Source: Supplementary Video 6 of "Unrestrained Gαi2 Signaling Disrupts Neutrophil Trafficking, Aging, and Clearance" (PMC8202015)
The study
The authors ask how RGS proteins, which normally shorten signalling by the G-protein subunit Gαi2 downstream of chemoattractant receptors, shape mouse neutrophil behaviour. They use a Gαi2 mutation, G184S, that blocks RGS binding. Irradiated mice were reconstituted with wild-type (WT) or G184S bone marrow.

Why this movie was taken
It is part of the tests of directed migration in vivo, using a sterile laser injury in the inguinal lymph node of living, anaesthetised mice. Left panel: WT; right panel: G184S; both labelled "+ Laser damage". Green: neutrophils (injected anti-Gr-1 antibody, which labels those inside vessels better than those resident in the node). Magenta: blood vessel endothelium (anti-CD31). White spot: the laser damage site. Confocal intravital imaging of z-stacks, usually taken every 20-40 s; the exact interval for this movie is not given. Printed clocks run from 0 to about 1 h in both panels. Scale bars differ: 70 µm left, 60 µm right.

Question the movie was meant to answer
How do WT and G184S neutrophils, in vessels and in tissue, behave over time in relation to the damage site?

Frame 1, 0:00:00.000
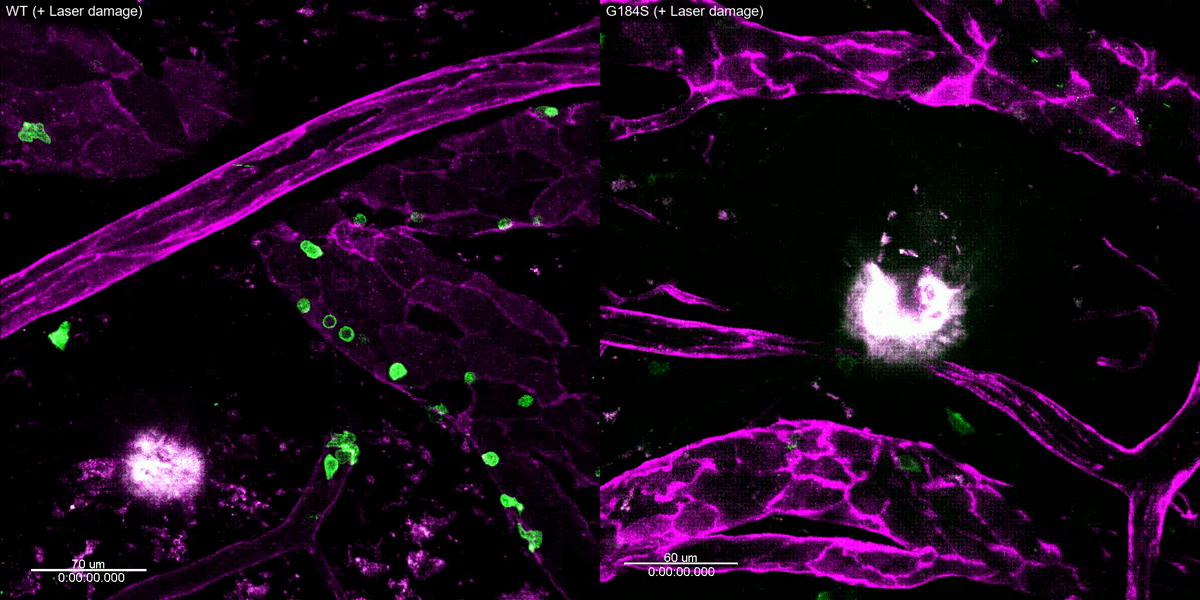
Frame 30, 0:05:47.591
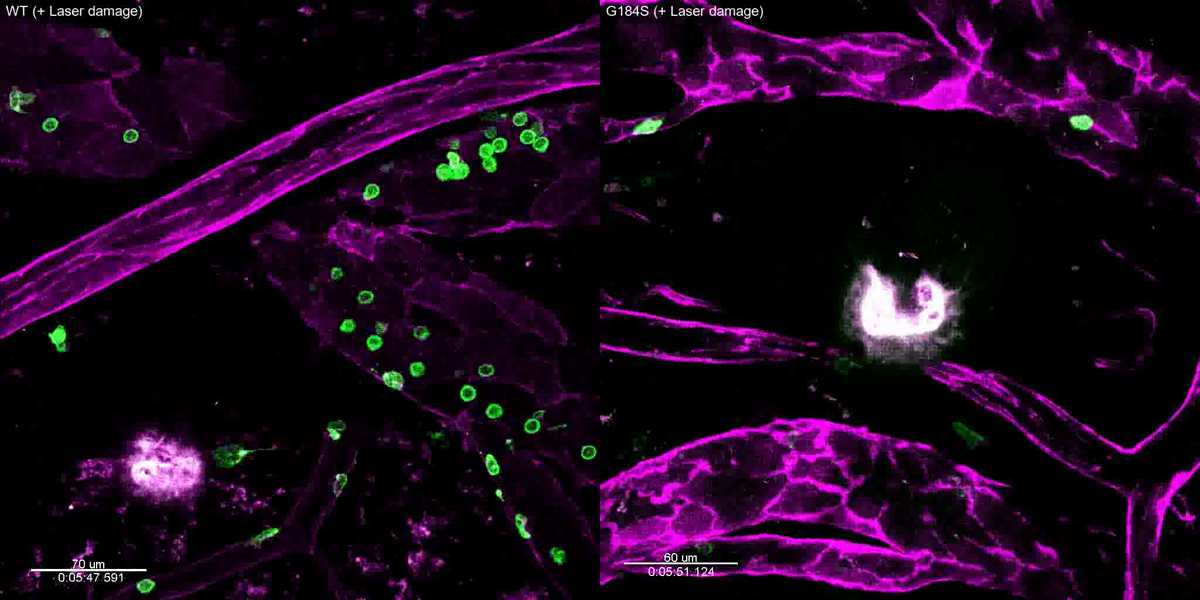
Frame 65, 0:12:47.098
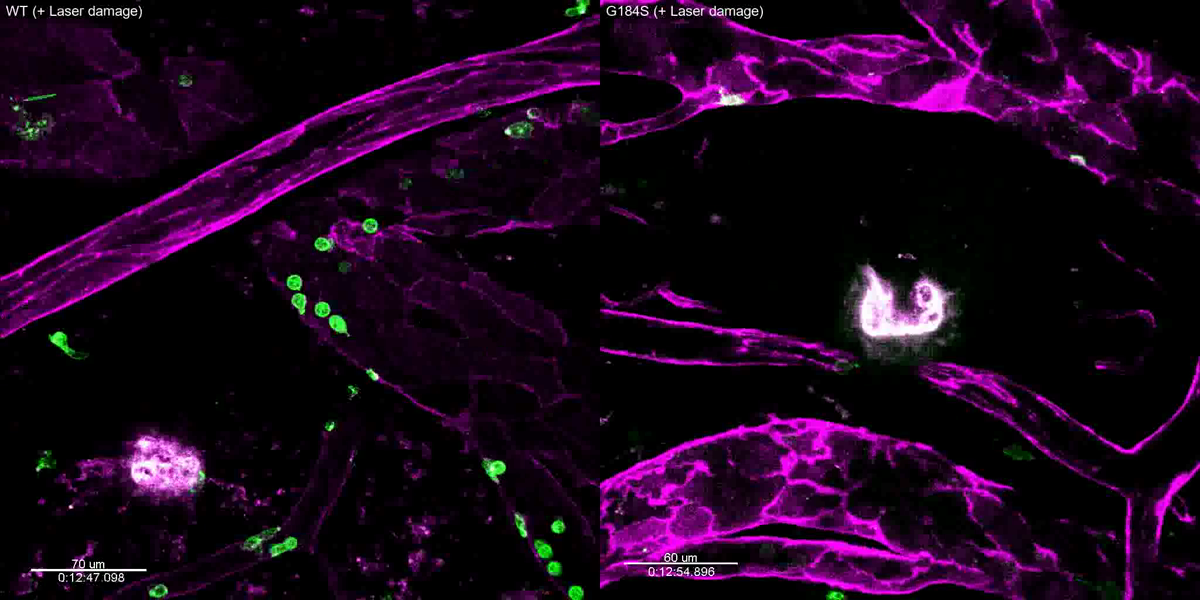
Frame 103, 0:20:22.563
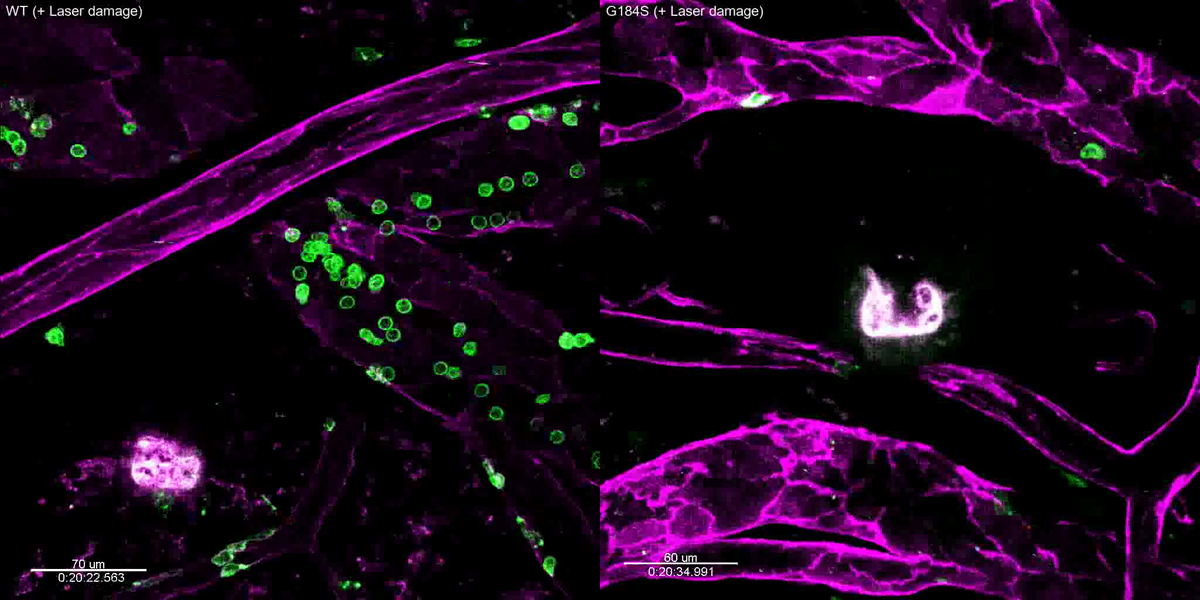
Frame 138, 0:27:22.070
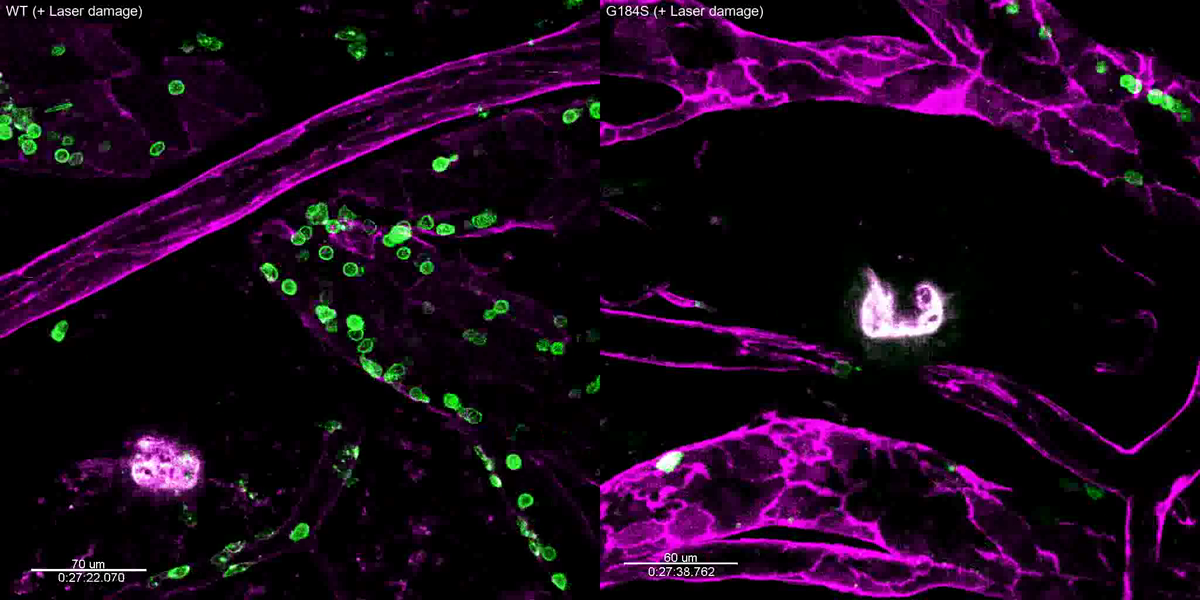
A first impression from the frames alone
One short stretch of venule wall is reoccupied by neutrophils for the whole hour and is also the visible exit site. Seen: a neutrophil sits at or very near the same stretch in nearly every sampled frame: 1-69, 94-129, 154-163, 197-223 and 248-265. It looks vacant around 37 min (frames 188-189), and a new cell arrests there by frame 197. That newcomer later pushes out through this stretch (about 44:45-46:20), and others then occupy it again. Rollers elsewhere in the vessel turn over in under a minute. Occupancy at clock zero suggests the site predates much of the wound response. Established: diapedesis in other venules concentrates at hotspots (pericyte gaps, perivascular macrophages, deposited chemokine). Inference: this wall stretch is a local adhesion and exit portal, not just the point nearest the burn.

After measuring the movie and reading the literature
Busy vessel-wall patch, but not the only exit
One short patch of a lymph-node vessel wall held white blood cells for much of an hour and let one out, but most of its excess comes from one long stay rather than many returning cells, and other patches of the same wall were as busy and also let cells out.

The test the portal claim most needs came out against it: without one long early track, the patch is no longer a peak (p = 0.90). The staining that would test its cause does not exist in this movie.

The first reader saw a neutrophil at one 15-20 µm stretch of WT venule wall for nearly the whole hour and proposed a local adhesion and exit portal. After removing repeated frames (158 distinct images) and finding little drift, I straightened 278 µm of one lesion-facing wall. There is a real local peak at arc 95-112 µm, about 0.6 of the hour. It empties at 33-38 min, a new cell arrests, and that cell leaves through the wall in frames 223-238. This is seen.

Turnover is overstated. From 0.6 to 32.6 min the occupancy is one continuous track wandering over 80-114 µm, one followable cell until about frame 96 and then joined by others. Only two refills follow a clear vacancy. The contrast with rollers leaving within a minute is therefore mainly between crawlers and rollers, not between places.

The patch is not unique. Three downstream stretches reach 0.58-0.70. Of 6 clear exits, 1 is here and 5 are elsewhere, the first already under way at frame 1. Two brief events at 105-110 µm are possible further exits. Exits are no more clustered than random points (p = 0.93; p = 0.47 with the possible ones).

Occupancy statistics are mixed. Full-wall peak p is 0.4-0.65. The upper wall is clustered if track fragments count as separate cells (p = 0.001-0.03) but not when bridged (p = 0.10-0.21). The test detects planted hotspots, though half-strength only just (p = 0.047), so a weak one could escape. The reader was right that nearness to the burn does not explain the patch: nearest wall is arc 49 µm.

The paper reports WT accumulation in HEVs and transmigration, with no site map in the text, Fig. 5 or Supplementary Fig. 6. Hotspots, at least three neutrophils per site, one or two per 100 µm, are known in cremaster, and lymphocyte hot spots in HEVs. What is seen here is ordinary arrest, crawling and exit at several places. A weak hotspot remains possible (about 12%).

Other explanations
1. True local adhesion and exit portal (about 12%). For: refill after vacancy, 1 clear and 2 possible exits in about 20 µm, patch not nearest the burn. Against: no peak without the first track, exits unclustered, exit offset about 10 µm. No pericyte, FRC, ICAM-1, chemokine or macrophage label exists in the movie, so the portal's cause cannot be tested here.
2. Point nearest the burn (under 3%). The nearest wall is arc ~49 µm, 122 µm away; the patch is 139-142 µm and the busiest stretches 199-230 µm away.
3. Edge stacking in projection or flow geometry as main cause (about 5%). The same edge at arc 115-165 µm is mostly empty, so stacking alone does not place the peak; flow was not measured.
4. Drift, fixed bright spot or repeated frames (under 2%).
5. First cell primes the wall for later ones: known in vitro (PMC10407253); two refills cannot test it here.

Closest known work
Nearest opened: PMC6456621 (passages). Neutrophil hotspots in inflamed cremaster, defined by at least three consecutive neutrophils at one site, usually one or two per 100 µm, with cells often staying over 20 min beneath endothelium. Same: adherent neutrophils and several exit places per vessel. Differs: lymph node and laser burn here, but only 1 clear and 2 possible exits at the patch, so it does not securely meet that definition.
PMC9715433 (opened, passages): hot spots and earlier 'exit ramps' in lymph-node HEVs, for T and B cells.
PMC10407253 (opened, passages): first-wave neutrophils prime sites for a second wave, in vitro.
PMC9672103, PMC8437435, PMC9827561, PMC10503216, PMC3448630 (abstracts only): proposed hotspot or exit determinants.
Left as new: at most a description of several neutrophil arrest and exit places along one lymph-node venule after laser damage; four searches found no such map.

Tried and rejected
Rejected: drift and repeated frames; distance to burn; unique occupied patch; unique exit; exit clustering (p = 0.93 and 0.47); peak independent of the first track (p = 0.90). Mixed: upper-wall occupancy p = 0.001-0.03 unbridged, 0.10-0.21 bridged. Limits: full-wall test is weak because touching downstream cells merge; one full-wall shape test at the highest threshold did depart from random (sd p = 0.036); exits were scored by eye after seeing the patch; abluminal map has a residual ridge error of a few px. Cannot be run: replicate vessels, pericyte/FRC/ICAM-1 staining.

